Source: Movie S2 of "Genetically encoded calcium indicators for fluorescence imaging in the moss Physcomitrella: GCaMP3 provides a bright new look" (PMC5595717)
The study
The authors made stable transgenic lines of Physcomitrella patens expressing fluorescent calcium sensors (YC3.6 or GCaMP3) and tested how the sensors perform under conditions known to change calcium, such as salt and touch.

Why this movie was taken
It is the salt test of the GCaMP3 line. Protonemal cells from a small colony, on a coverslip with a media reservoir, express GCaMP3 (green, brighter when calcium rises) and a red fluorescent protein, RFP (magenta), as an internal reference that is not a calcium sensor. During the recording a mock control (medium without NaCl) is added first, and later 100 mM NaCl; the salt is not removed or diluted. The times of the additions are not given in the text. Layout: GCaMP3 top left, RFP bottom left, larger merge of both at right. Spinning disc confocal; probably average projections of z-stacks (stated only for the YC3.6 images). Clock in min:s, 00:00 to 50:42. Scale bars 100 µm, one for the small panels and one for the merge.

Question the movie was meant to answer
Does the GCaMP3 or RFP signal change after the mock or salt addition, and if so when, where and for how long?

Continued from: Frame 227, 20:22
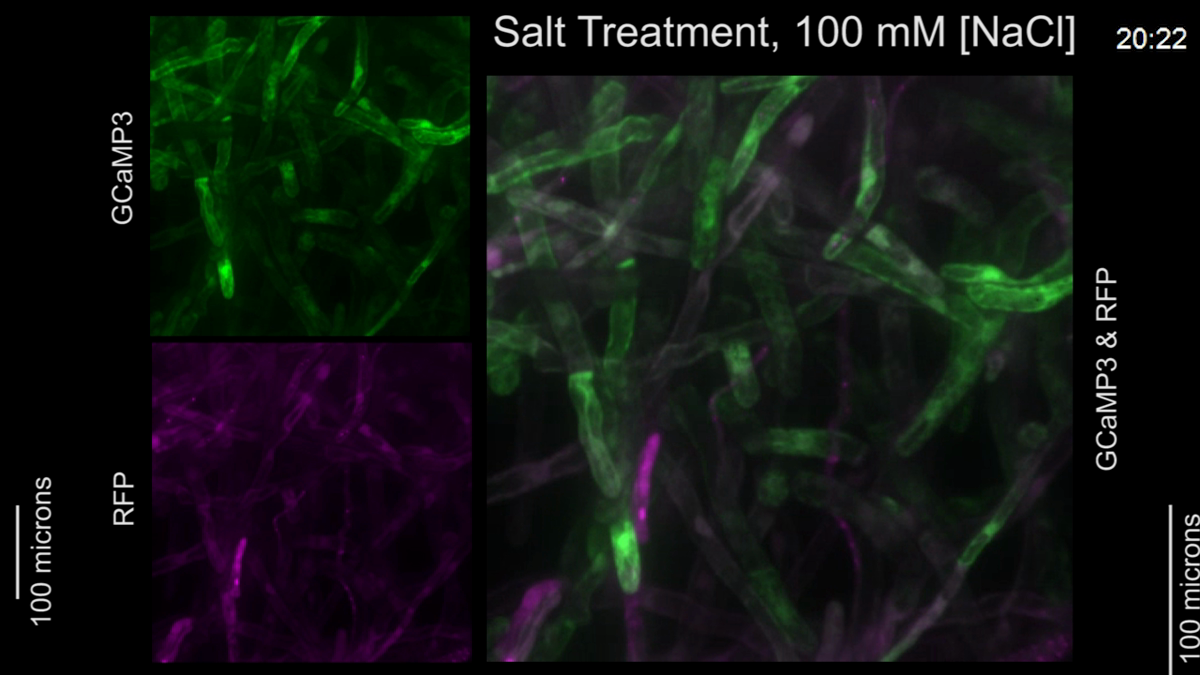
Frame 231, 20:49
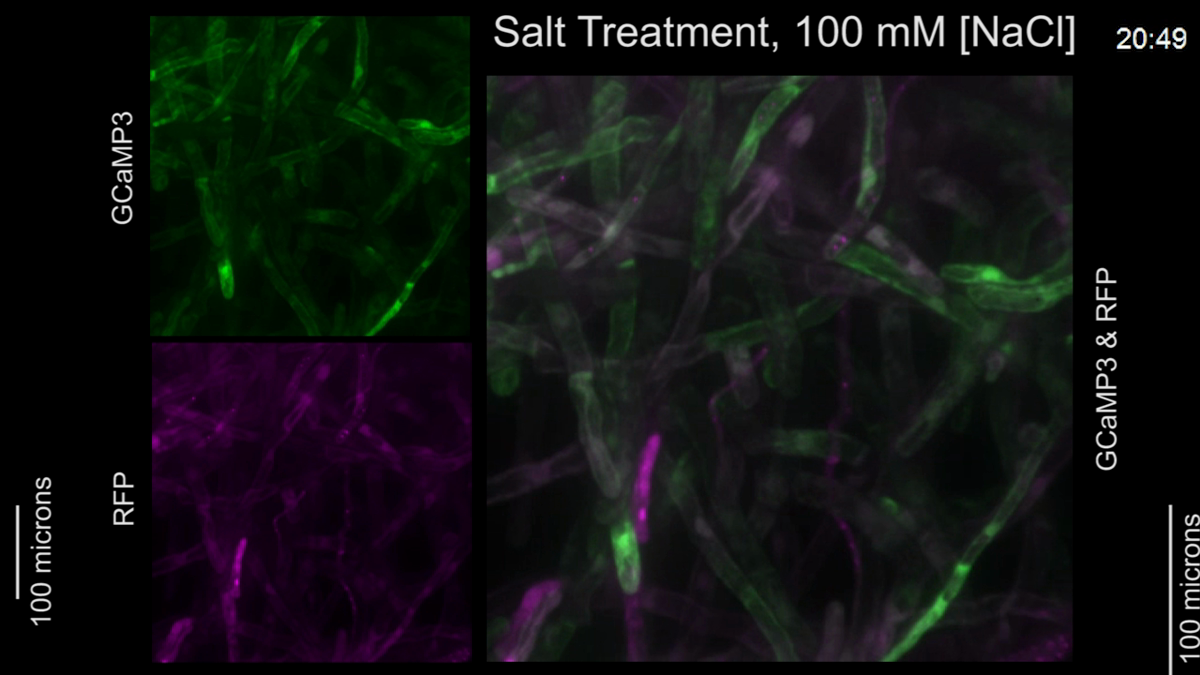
The long thin filament at the lower right now makes the strongest new calcium rise, even as the colony's response subsides elsewhere and the raised share of the field drops to about a third. Its mid-cell patch keeps its signal while GCaMP3 brightens sharply in the adjoining segment, up to a bright band that is probably their cross wall. RFP hardly changes there. The segments now peak in the reverse of their order before salt. At 20:22 the second segment was already lit, most strongly at the end away from the shared wall, so its rise probably started there and did not come across that wall. Salt seems to have started each segment separately.

A filament crossing near the centre also brightens, as does the filament running alongside the lower-centre one, a cell of its own that had stayed nearly quiet until now.

The flat-ended left cell, the central short cell and the horizontal cell right of the RFP-intense one dim. The horizontal cell was recruited only by 20:22, so its clearance is quick. The round end below the left bundle remains bright, perhaps through continued entry or slower export.

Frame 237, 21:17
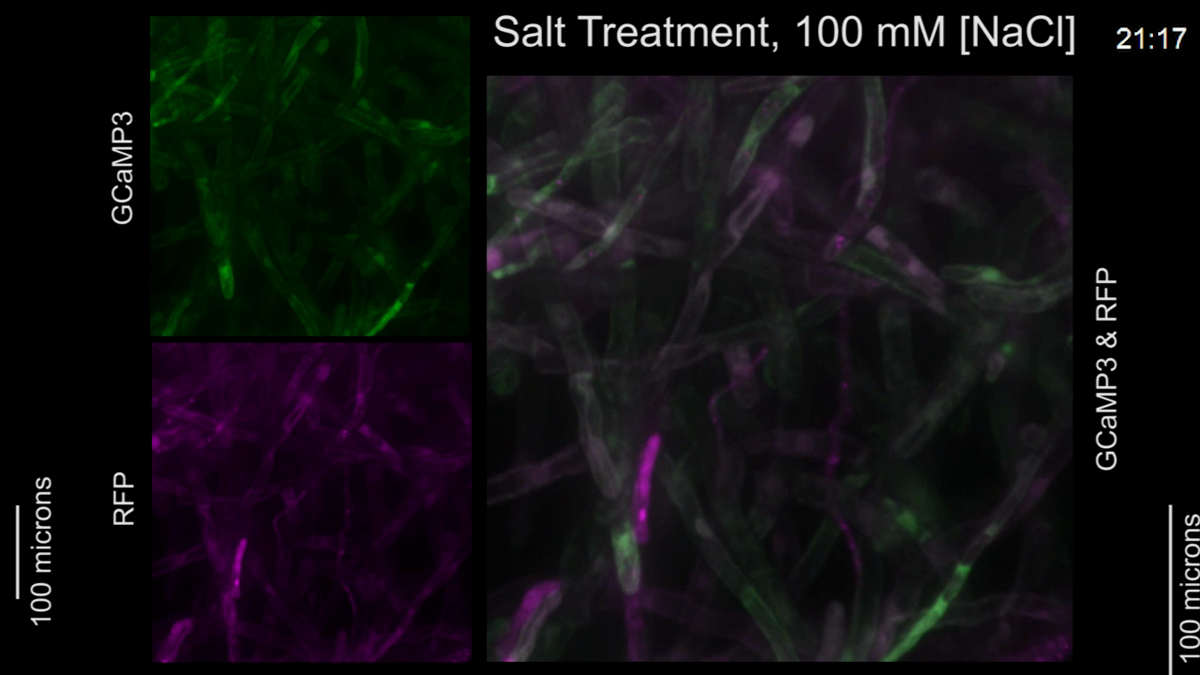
The colony's salt response is now mainly in recovery, with most cells bringing calcium down although NaCl has not been removed. In 28 s the raised share of the field falls from about 33% to 12%. GCaMP3 falls in the long right-edge cell, the nearby flat-ended diagonal cell, the crossing filament and the horizontal cell beside the RFP-intense one, while RFP brightness barely changes. The round end below the left bundle finally dims too, so it was slow to clear rather than stuck high.

In the lower-right filament, the segment with the mid-cell patch has nearly cleared, but its neighbour stays bright right up to the probable cross wall. Even if plasmodesmata pass a signal, they do not even out calcium here; each cell clears its own. The first segment's mid-cell patch remains visible in RFP, so thick cytoplasm, perhaps around the nucleus, explains part of its brightness.

A few late risers persist: a short stretch nearby brightens and extends, a thin upper-left filament strengthens, and part of the filament alongside the lower-centre one stays lit. This selective pattern argues against bleaching. The filaments are also moving back toward their pre-salt positions, as they would if cells regain turgor.

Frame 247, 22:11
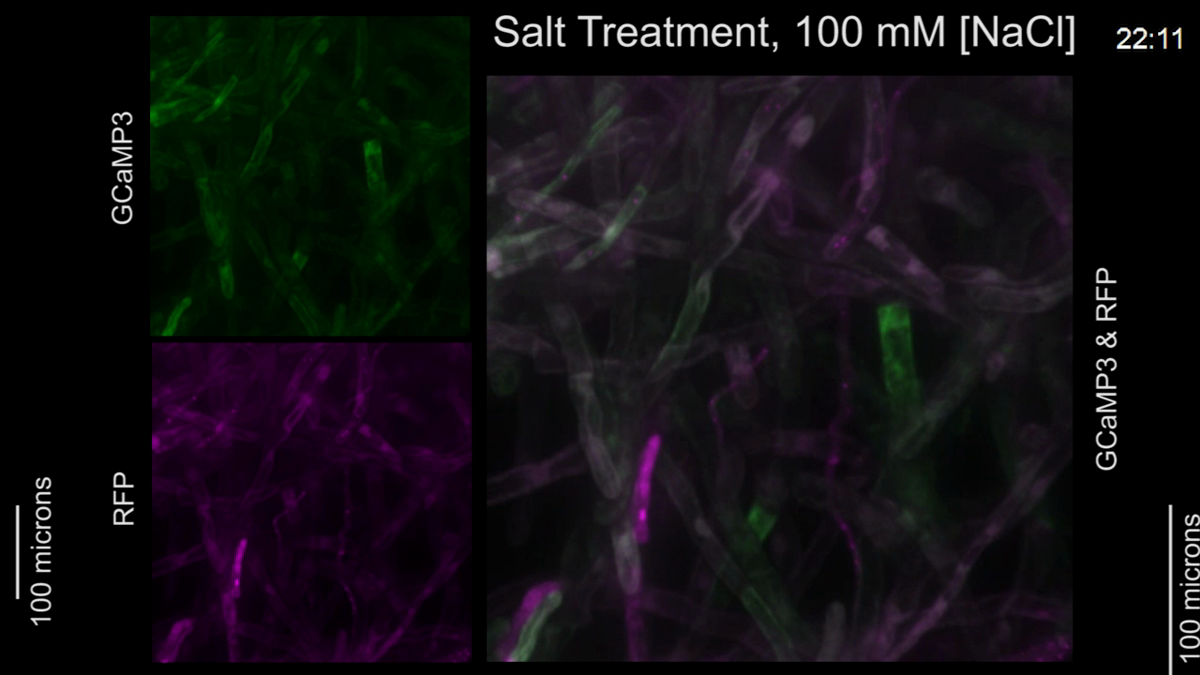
The colony keeps recovering, but a few cells still raise calcium about four minutes after the response began. The clearest is a blunt-ended cell right of centre: GCaMP3 is dim at 21:17, rises along much of the cell by 21:44, then strengthens at the flat end, probably a cross wall, by 22:11. The whole cell lights up before the end dominates, so this does not look like a wave starting at the wall. Dark spots inside are probably chloroplasts, which would exclude a cytosolic sensor. It has little RFP, a weak internal reference, but steady neighbours argue against a focus change.

A short cell at lower centre, one at the lower left and a thin central filament also brighten. Meanwhile, the bright lower-right segment loses most of its signal by 21:44, within about a minute of its strong rise, and the short stretch nearby fades by 22:11. Pumps probably clear each cell while the salt remains. The late risers may be slow to sense it, more shielded from it, or firing again.

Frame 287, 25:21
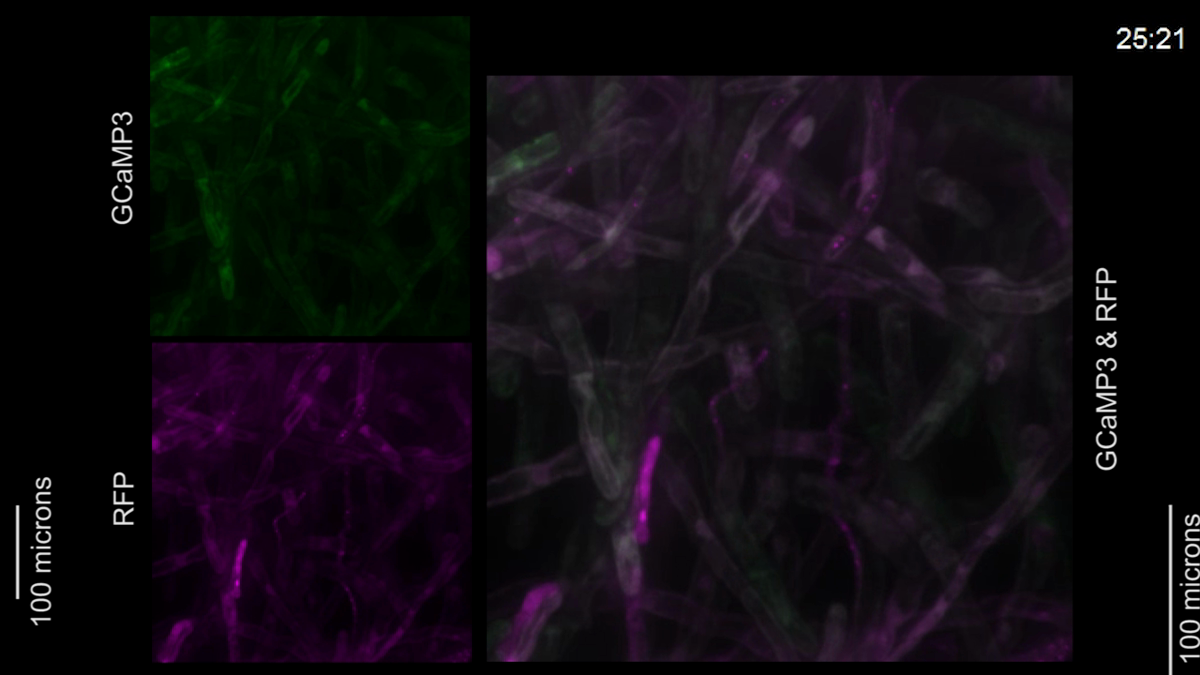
The colony has brought calcium back to baseline, ending its main salt response about six to seven minutes after it began. The label disappears by 22:38, but the NaCl stays, so the recovery is the cells' own, probably through pumping and closure of the entry or release channels. Around 24:27 GCaMP3 dips about 5% below its pre-salt level while RFP changes by only about 1%, and it is already climbing again by 25:21. A short undershoot would fit pumps still running hard after entry has stopped; because it reverses, bleaching explains it poorly.

The last responders finish one by one. The short lower-centre cell and the blunt-ended cell lose most of their GCaMP3 signal between 22:38 and 23:33. The thin central filament peaks near 23:05 and clears by 24:27, and a thicker lower-right filament also peaks near 23:05 and is dim by 24:00. At 25:21 an upper-left cell brightens with little RFP change, either a late response or returning spontaneous activity.

The filaments, displaced by almost 3 µm in salt, are now within about half a micrometre of their old positions, which suggests that living cells have regained turgor. The RFP-intense body has not slid back, so it probably cannot regulate its volume.

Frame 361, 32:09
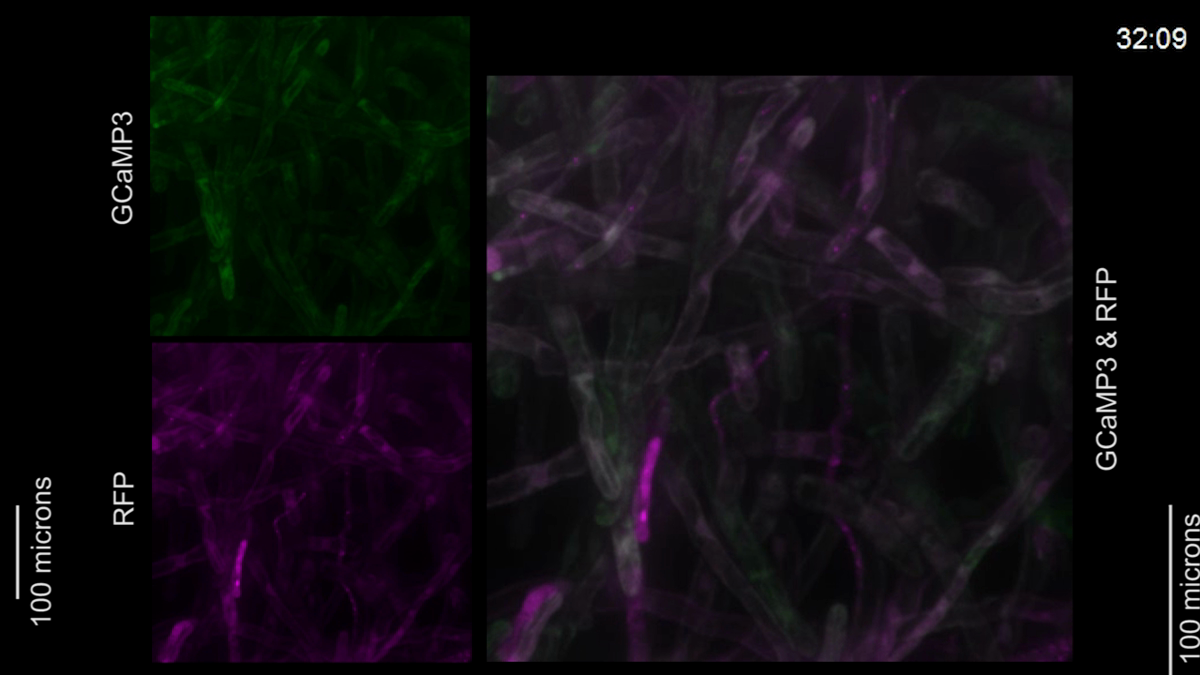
The colony stays near baseline in salt while individual cells again make isolated calcium transients, so recovery has not left them unable to signal. The clearest case is the front segment of the long diagonal cell row at the right, a strong salt responder at 19:28. Its GCaMP3 starts rising by 26:15, peaks at 27:10 at about two and a half times its resting level, and is near baseline by 28:58, with no matching RFP change. The bright part ends sharply at its rear, probably at a cross wall, and the segment behind stays dark. Nearly eight minutes separate its two transients, during which it probably restored its calcium gradients and its channels became able to open again. The blunt-ended cell of 22:11, right beside it, stays dark.

The upper-left cell peaks at 25:48 and dims by 27:10. A curved cell near the upper right brightens around 28:58. In the lower-right filament the first segment peaks at 31:14 and the next at 32:08, the order seen before salt. No collective rise follows. This sparse pattern resembles the activity before salt, but continuing sodium or osmotic stress could also be driving it.

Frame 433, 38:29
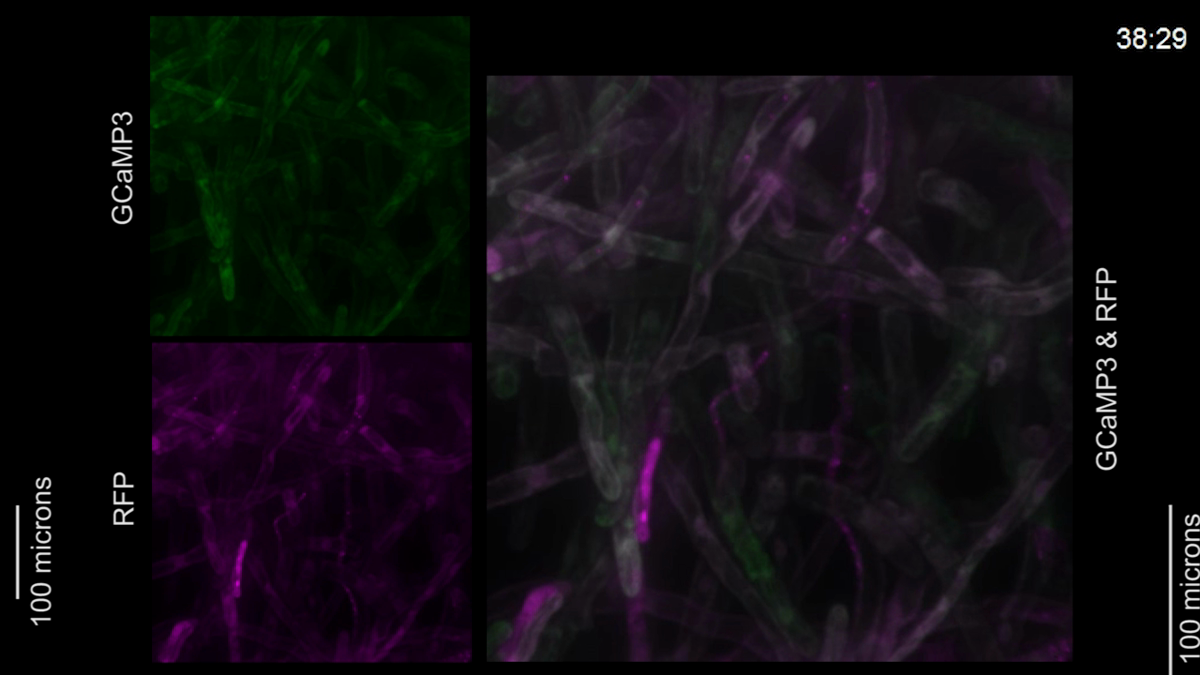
The colony holds its near-baseline state in salt while single cells keep firing, and the two segments of the diagonal cell row at the right take separate turns. GCaMP3 peaks in the rear segment near 33:30 and in the front segment near 35:19, on either side of the sharp boundary seen at 27:37. That boundary is probably a cross wall, so this is staggered firing of neighbours. The front segment last fired at 27:10, about eight minutes earlier, and the rear one in the main salt response. The new peaks are modest, and nothing here shows that salt drives them.

A rounded cell right of the RFP-intense one doubles its signal by 34:51 and clears within about a minute. A round end at the right edge and a cell at the lower left peak around 33:57. In the lower-right filament the first segment lights up again at 37:07 to 37:34, some six minutes after its last peak. A lower-centre cell brightens modestly from 37:35, strongest around 38:02 to 38:29.

RFP stays nearly steady, and no collective rise follows. Different cells thus repeat at different intervals, which points to local cycles of release, pumping and recovery.

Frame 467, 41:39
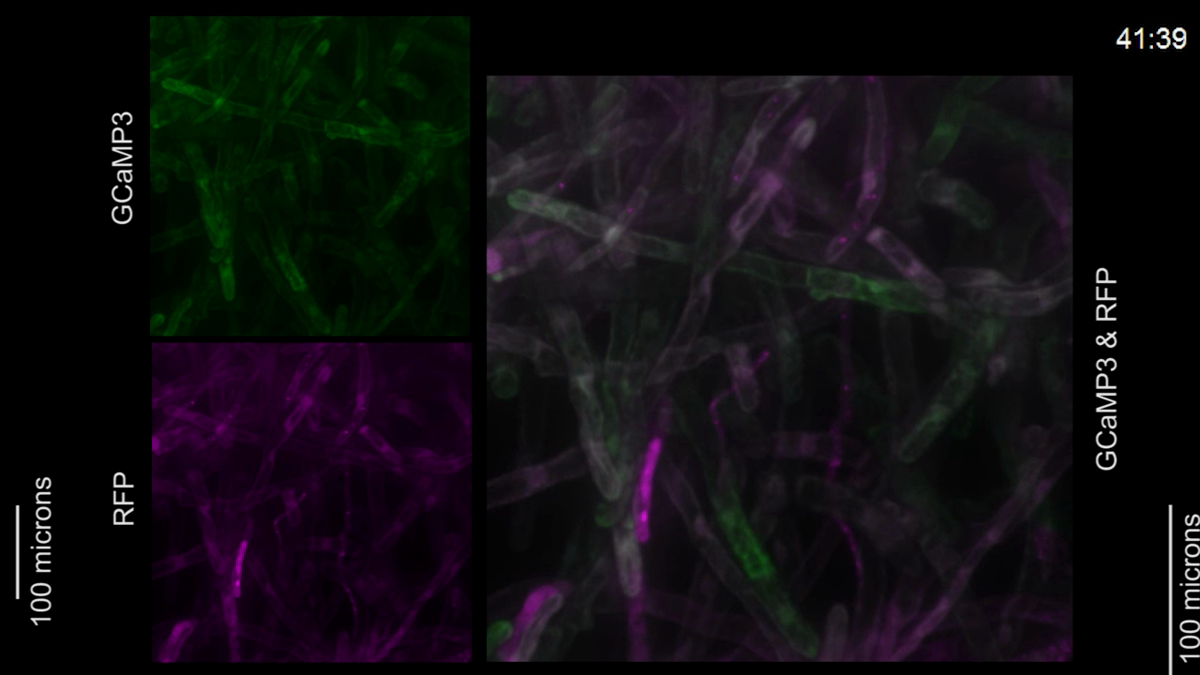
Several cells now raise calcium close together, the busiest moment since the main salt response, though most of the colony stays near baseline and no new addition is labelled. About 7% of the field is raised, against 2% at 38:29. In the long horizontal filament, GCaMP3 rises from 40:45 both in the thin band at a probable cross wall and in the segment beyond it. The two gain in step, unlike at 18:06, when the band led clearly; the band may simply be brighter because cytoplasm lines both faces of the wall. The filament's rounded left tip brightens too, from 41:12, and rises at both ends make one travelling wave less likely. A cell at the upper right lights up at 41:12. RFP barely changes.

The lower-centre cell fires again, more strongly, at 41:39, about three and a half minutes after its last peak. In the lower-right filament the next segment peaks at 39:23, following the first segment at 37:07 to 37:34, again in the same order. The rear segment of the diagonal row rises weakly near 40:45, seven minutes after its last peak, without its front neighbour. Independent cycles could coincide by chance; a shared trigger is unproven.

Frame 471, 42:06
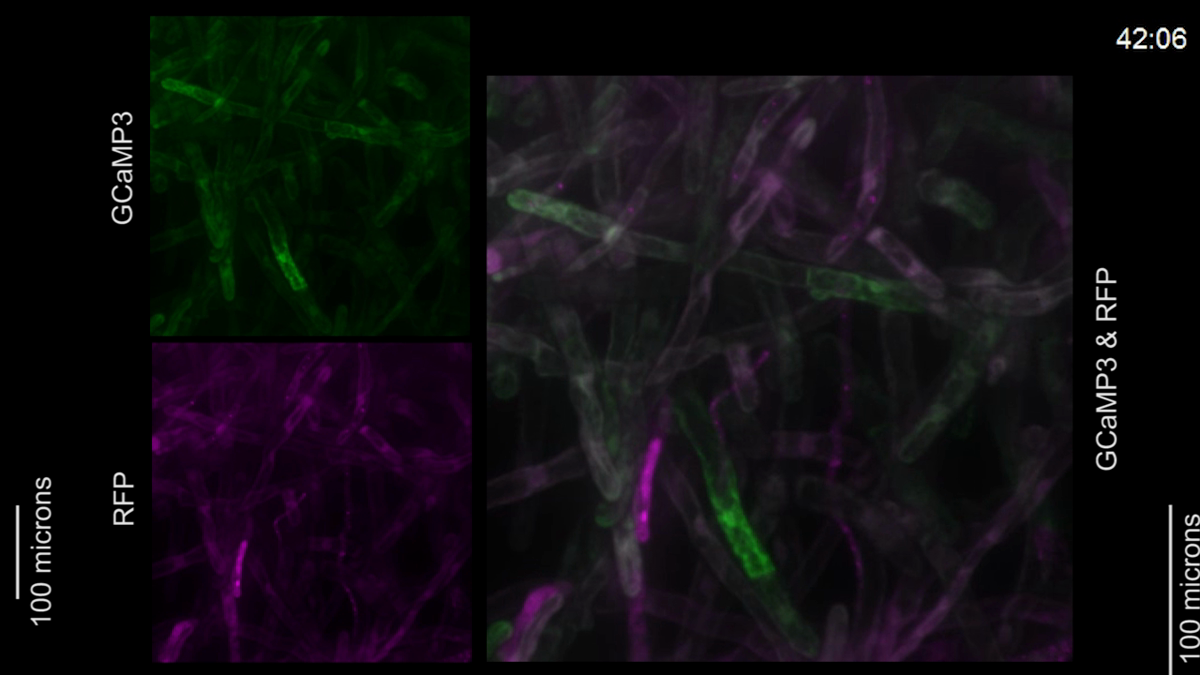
The lower-centre cell carries its calcium transient through to its rear while the other cells of this cluster hold or still rise. At 41:39 its GCaMP3 signal filled mainly the half next to the straight edge, probably a cross wall. By 42:06 that half is much brighter, and the signal reaches very roughly 50 µm farther back, with RFP barely changed. If this is one front, it moves at about 2 µm/s, close to the 19:01 estimate, and fits calcium triggering further release along the cell. This cell lit up in the same direction during the salt response, from the wall end at 19:01 to the rear at 19:28, so its wall end may be the more excitable one. A weak rise everywhere that only now becomes visible is the main alternative. Toward the rear the signal hugs the side walls, probably because a large vacuole confines the cytoplasm there.

The segment beyond the edge stays dim, so the wall still separates two calcium histories. The horizontal filament's left tip brightens further, the segment beyond its cross wall holds, and the short cell at the upper right is rising. Even so, the raised share of the field only edges up to about 7.5%, a tenth of the salt response, so this is no second collective response yet.

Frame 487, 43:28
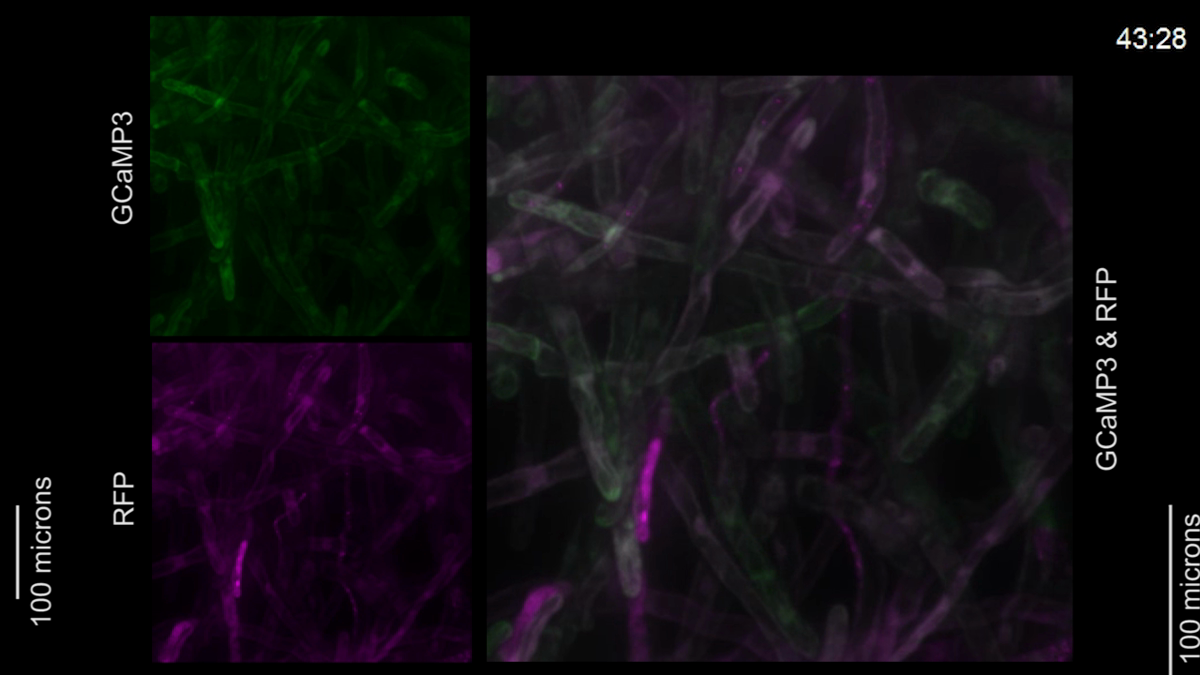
The lower-centre cell finishes its transient and its neighbours take their turn, so single-cell firing continues in salt without becoming collective. By 42:33 GCaMP3 strengthens in this cell's rear while the half near the straight edge is already dimming. This favours a travelling wave over the uniform rise I left open at 42:06. Both halves then fade, reaching near baseline by 43:28 with RFP steady, so clearance takes little more than a minute.

The filament crossing above the RFP-intense cell brightens from 42:33 and is strongest around 43:01. By 43:28 its middle dims while its far right end stays bright, which suggests a moving front or slower clearance there. A segment at the left edge in line with it also brightens, but overlapping cells hide whether the two connect. The upper-right short cell, an earlier salt responder, rises again, while the horizontal filament's segment clears and its left tip dims. Scattered cells can thus fire repeatedly; a shared trigger remains unproven.

